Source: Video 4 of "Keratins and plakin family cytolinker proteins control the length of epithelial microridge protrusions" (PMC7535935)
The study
The authors image the skin of living, anaesthetised zebrafish embryos to ask how actin, keratin filaments and the plakin linker proteins envoplakin (Evpl) and periplakin (Ppl) contribute to microridges, long narrow protrusions on the apical surface of periderm (outermost skin) cells. Finger-like precursor protrusions are called pegs.

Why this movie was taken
It compares two forms of the plakins in evpl−/−;ppl−/− double mutants at 48 hours post-fertilization. By the caption order, the first clip has head-rod fusions lacking the C-terminal tail (Ppl-GFP, Evpl-tdTomato) and the second has full-length versions; title cards introduce the clips. Tail domains can bind keratin; head domains can bind actin. The greyscale shows a Lifeact reporter for F-actin (RFP in the caption, GFP in the related figure legend); it appears inverted, so dark means more signal. Fusions were expressed mosaically in related experiments, so neighbouring cells may lack them. Confocal time-lapse; the printed clock (min:s) runs to 04:30 and appears to restart for the second clip. Scale bar 5 µm.

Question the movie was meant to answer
How does the surface actin pattern behave over several minutes with each form of the plakins, and do the two differ?

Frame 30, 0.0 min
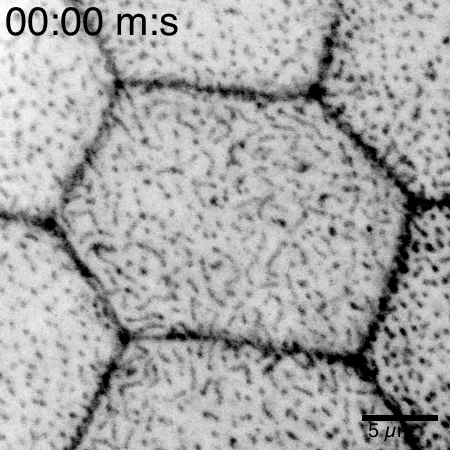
Periderm cells form the flat outermost layer of the zebrafish skin, and each builds actin-filled protrusions on its apical surface. In earlier work, finger-like pegs coalesce into long microridges, which later acquire keratin filaments. Envoplakin and periplakin could link the two filament systems, since their heads can bind actin and their tails keratin. These double mutants lack both native plakins, so the movie asks what the head-rod parts can do without the tail, then compares them with full-length protein.

The opening title card names the head-rod (HR) forms, so this is the tailless clip. At its start, Lifeact shows F-actin densest along the cell borders and at the vertices where three cells meet, as expected for a junctional actin belt. The central polygonal cell, about 24 µm across, carries many pegs under 1 µm mixed with thin, curved ridges, most a micron or two long and a few near 3 µm. Its neighbours to either side carry mostly isolated pegs, while the cell below has some short ridges near the shared border.

The central cell is therefore partway from pegs to ridges. Probably it expresses the fusions and the peg-bearing neighbours do not, which would mean that head-rod protein supports some elongation without keratin binding. Lifeact cannot confirm expression, and one frame cannot show whether these ridges last.

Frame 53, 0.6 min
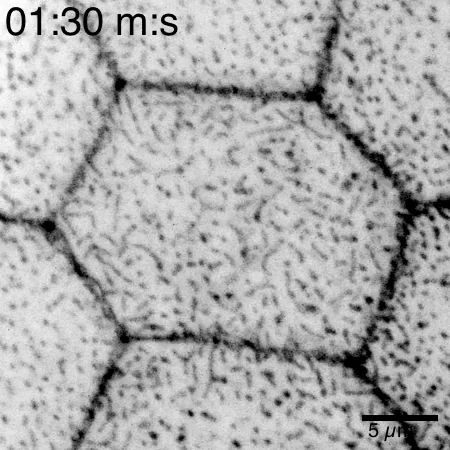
The central cell keeps remodelling its surface actin without building a network of longer ridges. The change is steady rather than wholesale: about four-fifths of its ridge and peg length lies in place from one image to the next, 30 s later, but only about 60% does after 90 s, when roughly 20% would match by chance. Many pegs and rods change outline or partner along the way, yet the cell ends with a similar mix, mostly under 2 µm. Some ridges hold throughout: several curved ones beside the left border and its vertex, up to about 3 µm long, and a thin ridge of about 2 µm toward the lower right. Toward the right border, where pegs dominated, more short rods now appear. The junctional belt and vertices hold their positions, so wholesale cell movement does not explain the rearrangement.

Rapid actin turnover probably underlies this, with pegs joining and separating as filaments assemble and disassemble; 30 s sampling cannot distinguish that from sliding. The tailless plakins permit modest elongation but, without keratin binding, may fail to stabilise most of it. The neighbours' pegs rearrange at a similar rate, so the motion itself need not depend on the fusions, and the full-length clip is the needed comparison.

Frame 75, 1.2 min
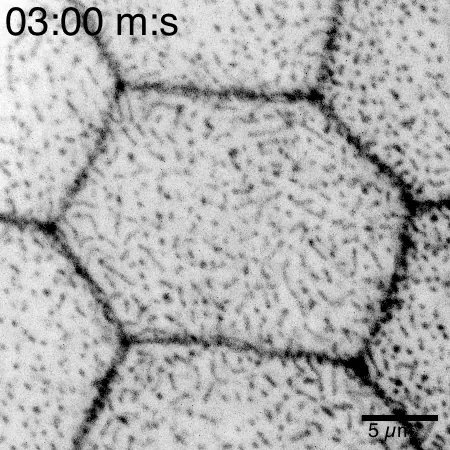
The central cell keeps joining and breaking its short actin structures, and this time one join clearly holds. In its lower right, a thin ridge about 2 µm long that was already present at the clip's start takes in the peg beyond its upper end by 02:00 and reads as one curved ridge, about 3.5-4 µm long, at 02:30 and 03:00. A ridge can therefore lengthen by capturing a peg at its end. The result only modestly exceeds the 3 µm ridges the cell already held near its left border, where the curved ridges beside the vertex also persist. Pegs and rods elsewhere keep shifting, so the cell as a whole has not progressed toward long microridges. Head-rod plakins, if present here, therefore appear compatible with occasional fusion and with some lasting ridges, while the lack of keratin binding may keep most fusions from lasting.

Ridges near borders are easy to follow in the neighbours too: the cell below keeps short parallel ridges beside the lower-right vertex, and the right-hand neighbour holds a close pair beside it from 02:00. The junctional cortex may locally steady or align actin there. If those neighbours lack the fusions, some short ridges do not need them, which weakens the inference that ridge-bearing identifies an expressing cell.

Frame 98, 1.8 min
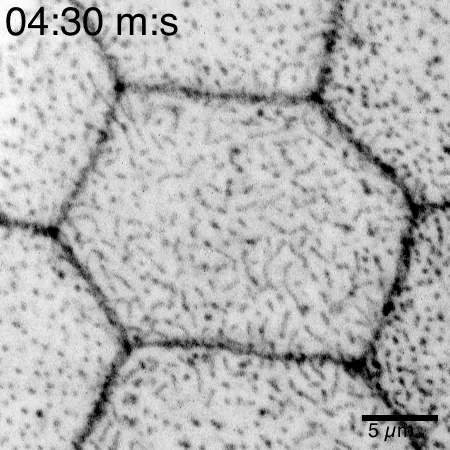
The central cell reaches the end of this clip still turning over its surface actin, without building a network of long microridges. After the full 4.5 min, a little under 40% of its original ridge and peg length still has actin in place, against roughly 20% expected by chance. Its curved lower-right ridge is among the survivors: it remains traceable through 04:30, its core having been present since 00:00, while its upper end bends into a hook and a dense actin spot gathers at its lower end by 04:00. A curved ridge beside the left vertex has likewise lasted the whole clip. A fainter angled ridge closer to the right border persists while altering shape. Most pegs and short rods elsewhere have changed partners or outline.

Some ridges can therefore outlive the usual turnover in this tailless form, so keratin binding by the plakin tails is not strictly required for a ridge to last minutes. Head-rod plakins may hold some actin together, with the missing tail limiting how often joins endure or extend.

Border stabilisation looks partial: the cell below keeps parallel ridges beside the vertex, but the right-hand neighbour's close pair becomes short rods and a loop.

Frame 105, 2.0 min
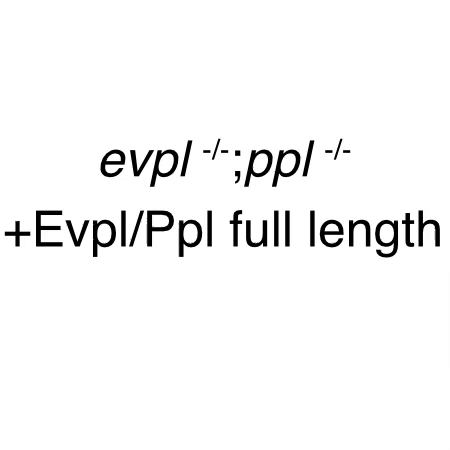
Full-length envoplakin and periplakin now replace the tailless forms: the title card names the same double-mutant background with both intact proteins added back. No cells are visible, so this interval shows nothing new about actin. The clip that ended at 04:30 was opened by its own card naming the head-rod forms, so the order is settled, although which of its cells expressed the fusions remains unknown.

The added part is the tail, which can bind keratin, so full-length plakins could couple surface actin to the keratin network. If that coupling stabilises joins between pegs, expressing cells should carry longer ridges that stay in place for minutes, where the tailless clip showed mostly short structures, over half of whose length was no longer in place after three minutes, with a few lasting ridges. If turnover looks similar, keratin binding matters less than I have suggested. Different cells are likely to be compared, so differences in expression level or developmental stage could also contribute.

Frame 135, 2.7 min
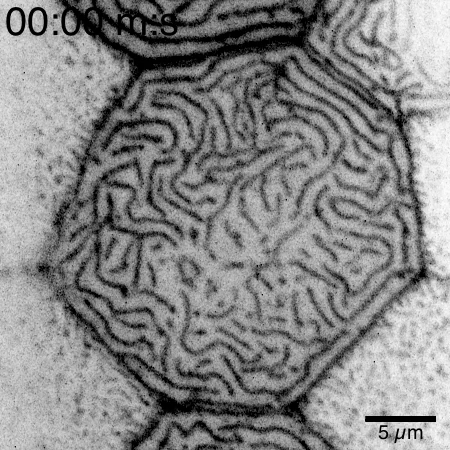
The full-length plakins very probably let the central cell build true microridges. At the clip's first time point, Lifeact marks long, winding ridges over most of its apical surface, many 5-10 µm long, against the mostly 1-2 µm rods of the tailless clip. They run parallel along several borders, while the middle keeps shorter ridges and a few pegs. In other work, microridges form from the periphery inward, so the centre may be the least mature region.

The cells above, below and to the upper right also carry ridges, but those to the left and lower right carry mainly scattered pegs. Such sharp differences across shared borders fit mosaic rescue acting within each expressing cell, and make embryo stage a poor explanation. Lifeact still does not identify the expressing cells, and its background also differs between them.

The tail, probably through keratin, thus appears to promote elongation; whether it stabilises ridges needs later time points.

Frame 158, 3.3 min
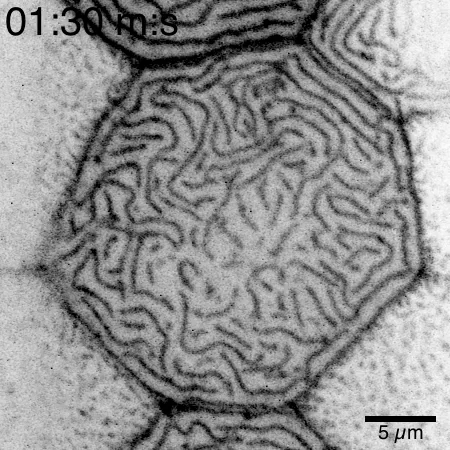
The full-length plakin cell keeps most of its long microridges recognisable for 90 s while editing how they connect. About three-quarters of its ridge length is still in place, against about 60% over the same time in the tailless clip. The border-parallel ridges and the large arch near the left border hold their places. Near the arch, one winding ridge becomes continuous by 00:30 and stays so through this interval. The arch's inner end joins the ridge below it, clearly by 01:30. Inward from the right border, two neighbouring parallel ridges close into a hairpin by 01:00-01:30. Other contacts are brief: the arch's outer end meets a short rod at 00:30, then is parting from it by 01:30. Beside the upper border, ridges converge on a dense actin patch that persists throughout.

Full-length plakins thus seem to stabilise ridges without freezing them. Probably the tail's keratin attachment holds the ridge body while actin at the ends still grows, shrinks and fuses. Pegs and short rods in the cell's centre change more, consistent with less mature ridges there. Long ridges are also easier to track than pegs, which may exaggerate the difference. The peg-bearing neighbours still form no long ridges.

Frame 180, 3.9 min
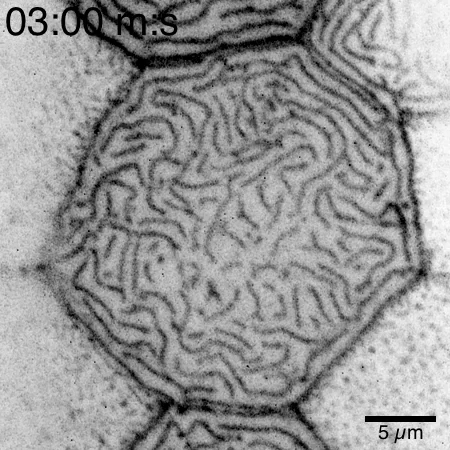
The full-length plakin cell still keeps its ridge layout while swapping connections within it. The parallel rows along the upper-right border and the nested arcs beside them have stayed traceable since the clip began, and about two-thirds of all ridge length is in place after 3 min, against a little under half in the tailless clip. Stability is not permanence: the winding ridge near the arch thins to a near-break by 03:00. Inward from the right border, a V-shaped ridge weakens and breaks by 02:30, leaving an isolated rod.

Dense actin both disperses and gathers. The patch beside the upper border fades between 02:00 and 03:00, and ridges that converged on it now run continuously beneath that border. Beside the right border, a ridge bends into a hook and joins its neighbour by 02:30, its Lifeact signal nearly doubling relative to the cell's other ridges by 03:00. This could be local actin assembly or bundling, or myosin-driven crowding: apical contraction helps pegs coalesce and myosin minifilaments promote ridge fission and fusion in other work (PMC10238495).

Central rods and pegs still rearrange most. Keratin attachment probably steadies the ridge body while its actin remains open to severing and fusion, though keratin itself is not imaged.

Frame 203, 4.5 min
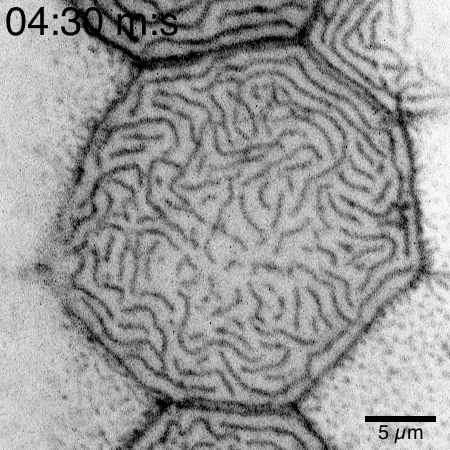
The full-length plakin cell ends the clip with its ridge layout largely intact: about 63% of its ridge length is still in place after 4.5 min, including many border-parallel ridges and the large arch near the left border. Its ridges still make and lose connections. Inward from that arch, a ridge end that was free at 03:30 meets the winding ridge by 04:00 and stays joined at 04:30. Below, another ridge extends toward the centre into one long diagonal, while central rods give way to a curved ridge about 4 µm long. The hairpin inward from the right border reopens by 03:30, and the centre loses a dense actin spot.

Beside the right border, the Lifeact-rich hook compacts from an open loop into a denser patch by 04:30. Its signal stays nearly twice that of other ridges, so actin has been gathered and kept there for two minutes; disassembly is not seen.

The tail thus seems to favour long, durable ridges, probably through keratin, without stopping actin remodelling. Length alone does not explain the contrast with the tailless clip: structures of similar size, 1-3 µm, also keep their places better here, about 77% against 60% over 90 s. Keratin and fusion levels remain unseen, and one main cell per form limits the comparison.

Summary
Periderm cells build actin pegs on their apical surface and join them into microridges; plakins can link this actin to keratin. In the tailless (head-rod) clip (printed 00:00-04:30), the central cell carried pegs and rods mostly under 2 µm long. They rearranged steadily: about 80% of their length was in place after 30 s, 60% after 90 s and 37% after 4.5 min, with roughly 20% expected by chance. Some ridges near the left border lasted throughout, and one ridge of about 2 µm grew to 3.5-4 µm by taking in a peg (02:00-02:30), but no network of long ridges formed.

With full-length plakins (clock restarted), the central cell already had winding ridges, many 5-10 µm long, at 00:00. About 78% of ridge length held over 90 s and 63% over 4.5 min. Connections kept changing: a hairpin closed by 01:30 and reopened by 03:30, a V-shaped ridge broke by 02:30, and a new join formed by 04:00. An actin patch beside the upper border dispersed by 03:00, leaving continuous ridges beneath it. Probably the tail, by binding keratin, favours elongation and steadies ridge bodies while their actin stays open to remodelling.

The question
The two forms differ in this pair of cells. Without tails, surface actin stays as pegs and short rods, over half of whose length is no longer in place after 3 min (00:00 against 03:00, first clip). With full-length plakins, long ridges keep most of their layout for minutes while still joining and breaking (01:30 against 04:30, second clip). Both forms permit joining, and both retain some ridges.

The movie answers partly: the contrast in pattern and persistence is clear, and it remains among structures of similar length (1-3 µm), which in the paper's wild-type movie at 24 hpf persist about as well as in the full-length cell. Its cause is inferred. Keratin and fusion levels are unseen, and each form has one main cell. Ridge assembly in the rescued cell preceded the clip, so how the tail promotes elongation was not observed.

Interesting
1. In the full-length clip, ridges nearest the borders run parallel to them and last, even beside peg-bearing neighbours. The expressing cell's own junctional cortex may align ridges, without needing a ridged neighbour. The pattern is clear; the cause is a guess. Laser-cutting one border, or mapping ridge angle against distance from it, would test this.

2. Dense actin appeared at one border and faded at another. A hook beside the right border joined its neighbour by 02:30 and compacted into a patch by 04:30, its Lifeact staying nearly twice that of other ridges, while the patch beside the upper border dispersed. This could be local contraction gathering actin, or local assembly balanced by loss elsewhere. I am fairly sure of the events but not their cause. Imaging myosin with actin every few seconds, with and without myosin inhibition, would separate these.

3. Ridges break and rejoin while the overall layout survives. Breaks may fall where keratin is sparse or not yet attached. This is speculative; imaging keratin and Lifeact together would show whether keratin gaps precede breaks.

